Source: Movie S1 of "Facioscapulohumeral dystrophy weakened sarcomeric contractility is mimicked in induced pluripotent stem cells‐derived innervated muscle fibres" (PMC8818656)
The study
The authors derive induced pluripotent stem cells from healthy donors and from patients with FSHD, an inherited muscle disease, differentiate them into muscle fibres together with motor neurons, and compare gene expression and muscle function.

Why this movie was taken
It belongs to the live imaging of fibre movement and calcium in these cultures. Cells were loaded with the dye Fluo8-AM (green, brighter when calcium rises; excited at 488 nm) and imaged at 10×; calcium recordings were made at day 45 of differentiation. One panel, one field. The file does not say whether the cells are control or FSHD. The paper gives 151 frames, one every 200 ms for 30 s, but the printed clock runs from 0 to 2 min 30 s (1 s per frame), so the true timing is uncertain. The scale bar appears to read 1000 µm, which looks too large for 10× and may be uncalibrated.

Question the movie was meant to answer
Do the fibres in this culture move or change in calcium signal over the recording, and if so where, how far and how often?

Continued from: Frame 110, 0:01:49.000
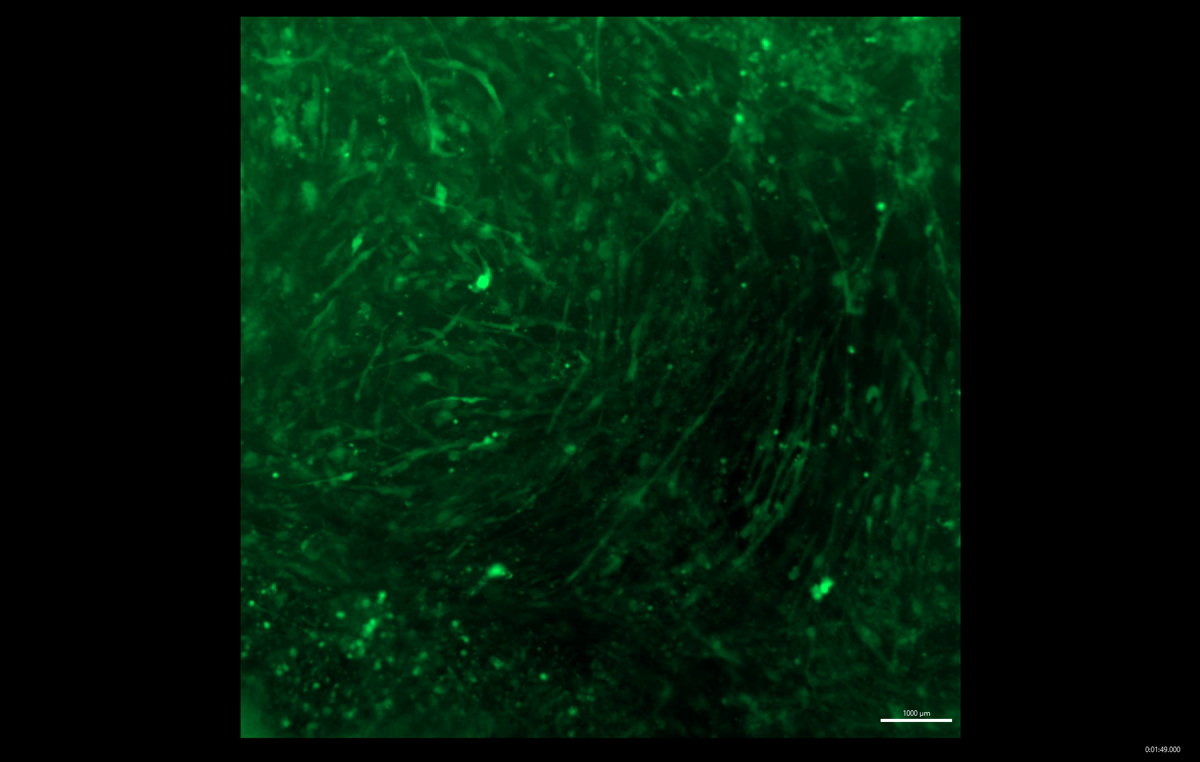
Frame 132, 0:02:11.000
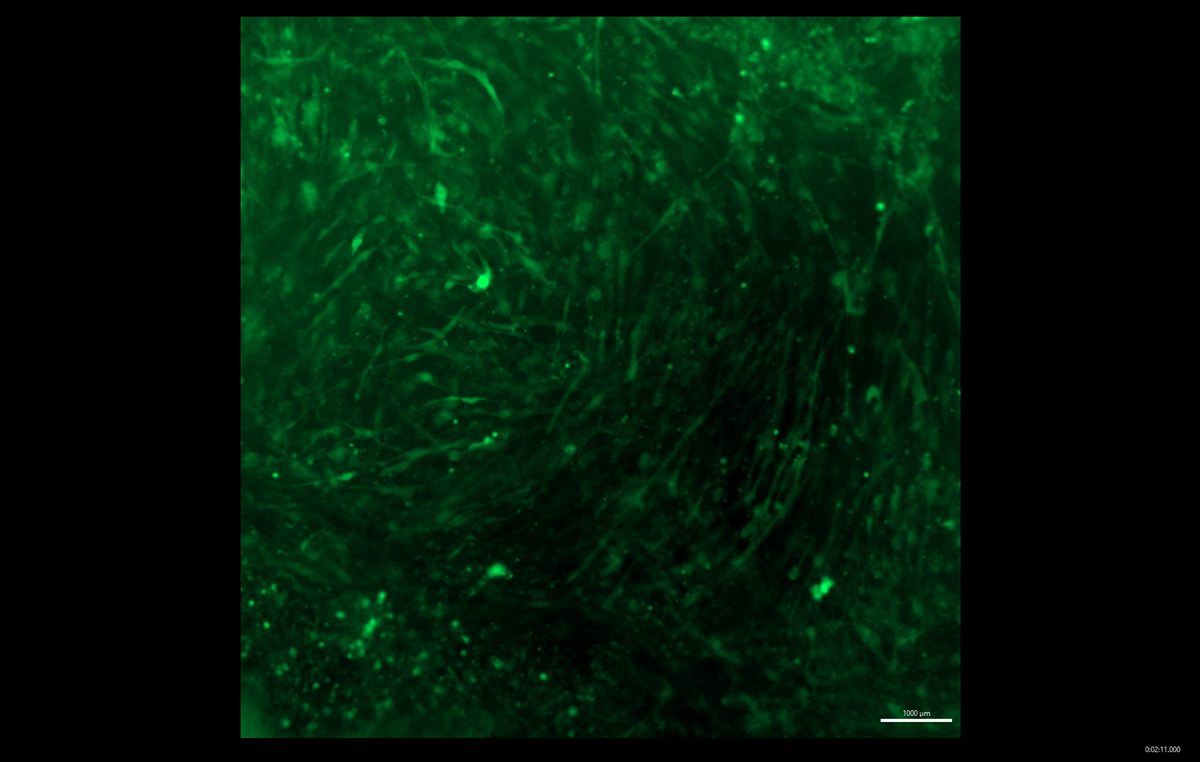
The aligned bundle continues to fire at short intervals: its strands fill together near 0:01:52, 0:01:58, 0:02:04 and 0:02:09, and are fading by 0:02:11. Probably SERCA returns enough calcium to the stores for the next release within a few frames, while a rhythmic neuron or spontaneous fibre excitation restarts it.

A compact cell with a short process, silent until now, switches on near the end of the long fibre closest to the forked strands. It fires four times, near 0:01:56, 0:01:59, 0:02:03 and 0:02:07, then decays. A brief burst from rest suggests a newly arriving input or an excitable neuron, but the dye cannot identify the cell. Its neighbours do not change rhythm with it.

The long fibre through the broad cell rises with the bundle at 0:01:58 but two frames before it at 0:02:07, so their order still wanders. The spindle cell now brightens only one frame before the bundle, having led by two frames earlier in this stretch. Two rhythms of similar but unequal length would drift past each other in this way. The long fibre near the top has dimmed.

The bundle's bright spots keep their spacing, so this firing produces no visible shortening.

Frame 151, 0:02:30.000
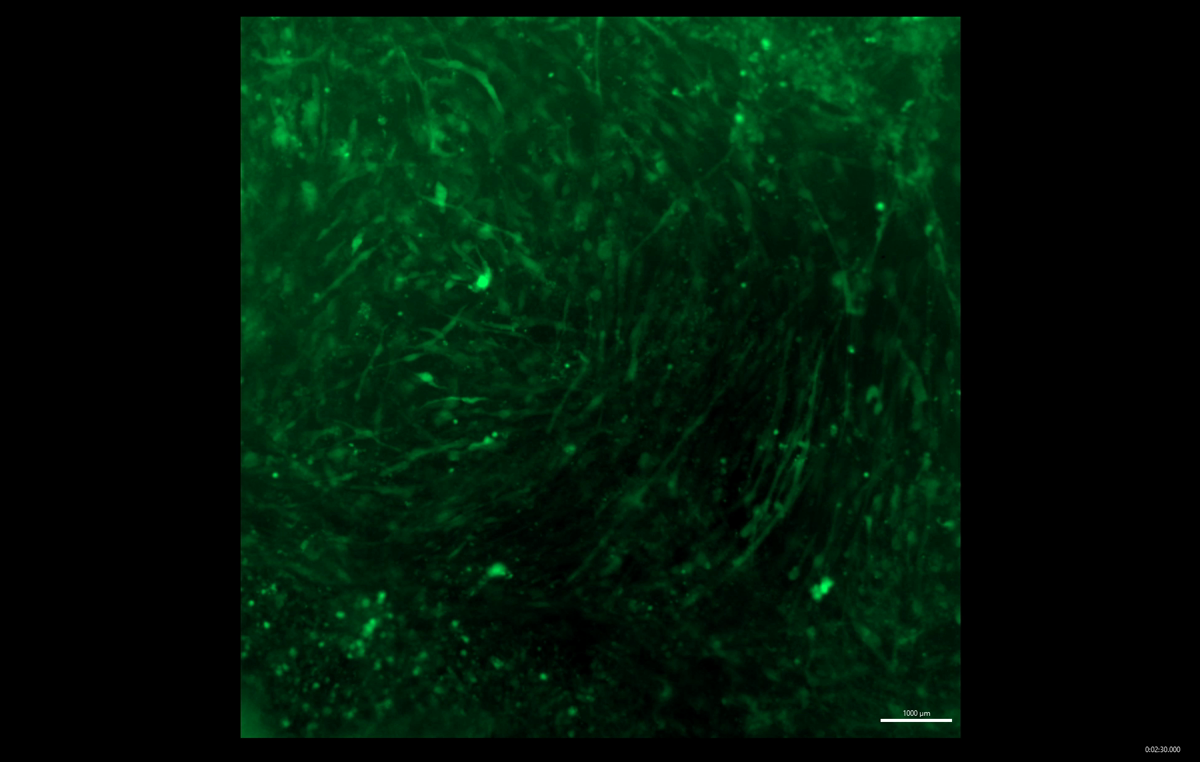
The aligned bundle is firing slightly faster: its strands fill near 0:02:14, 0:02:19, 0:02:24 and 0:02:29, now about five frames apart rather than six. This is about 1 Hz on the paper's timing or 0.2 Hz on the printed clock; the faster reading probably suits muscle calcium clearance better. The culture could be warming, or light or a changing nerve input could be raising excitability. A pacemaking neuron and self-excitation by coupled fibres both remain possible.

The long fibre through the broad cell brightens two frames after the 0:02:24 event, again out of step with the bundle. The spindle cell, which used to lead, has drifted level with the bundle and in the last cycle rises one frame after it, which weakens the idea that it lies upstream.

The thin process entering the outer hooked cell, silent since 0:00:45, fires again at 0:02:27, so its long quiet was reversible and it had neither died nor lost its dye.

Bright spots on the bundle keep their spacing, so the recording ends with repeated calcium release but no visible bundle shortening. Contraction may be weak, uncoupled or mechanically restrained.

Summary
In this nerve-muscle culture, calcium rises repeatedly in many single cells and small groups, each on its own cycle. Probably, membrane excitation releases calcium from the sarcoplasmic reticulum and SERCA returns it; slender or compact cells could instead be neurons.

The aligned bundle is the clearest unit. Its strands filled together 26 times from 0:00:04 to 0:02:29, rising within one or two frames and only partly clearing before the next rise. Its cycle shortened from about six frames to five near the end. The relative size of most rises stayed similar although overall signal fell, which suggests bleaching or dye loss rather than failing release. The long fibre through the broad cell fired 15 times, the spindle cell 25 and the small tethered cell 21, all drifting relative to the bundle. A forked cell and the hooked cell inside the arc fired together four times between 0:00:19 and 0:00:45, then stopped. One compact cell, silent for almost two minutes of the clock, fired a burst of four from 0:01:56.

The bundle never visibly shortened. The tailed cell's body slid smoothly toward its tail and later dimmed.

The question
Calcium: yes, often and locally. The bundle fires every 5-7 frames (mean 5.8), about 10 per minute on the printed clock or 52 per minute on the paper's timing. Cells range from one firing about every three frames (the outer hooked cell) through about ten (the long fibre) to brief episodes. There is no culture-wide wave.

Movement: no fibre twitch was detected. Two clear spots at the bundle kept their spacing to within 0.1% across the firings, although contraction held at fixed ends could be missed. Only the tailed cell clearly moved, by about half a body length, mostly before frame 46. Absolute times and distances are unreliable, and control and FSHD cannot be compared from one unlabelled field.

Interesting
1. Synchrony is local. The bundle's strands always rise together, and the forked and hooked cells shared all four firings, while other tested cells drift past the bundle. A shared motor axon, gap junctions or one fused syncytium could explain each unit. I am confident of the synchrony, not its cause. In similar iPSC cultures, α-bungarotoxin and tetrodotoxin stopped contraction [PMC7349825], so the same drugs would test nerve drive here; carbenoxolone would test coupling, and membrane and neurofilament staining would show fusion and axons.

2. The bundle releases calcium without visible shortening. Similar cultures contract from about day 19 [PMC7349825], so immaturity alone may not explain it; the force could be too weak, the fibre ends fixed, or these strands uncoupled. I am fairly confident that any local shortening is small. Higher-magnification displacement tracking, α-actinin staining and force measurement on a soft substrate would distinguish these.

3. The tailed cell's body moves toward a stationary tail, while it and other very bright cells dim. The slide is convincing and is not a twitch. Injury, perhaps from light, or ordinary migration could move it; bleaching, falling calcium or leaving focus could dim it. A viability dye, a calcium-insensitive reference dye and lower illumination would test this.

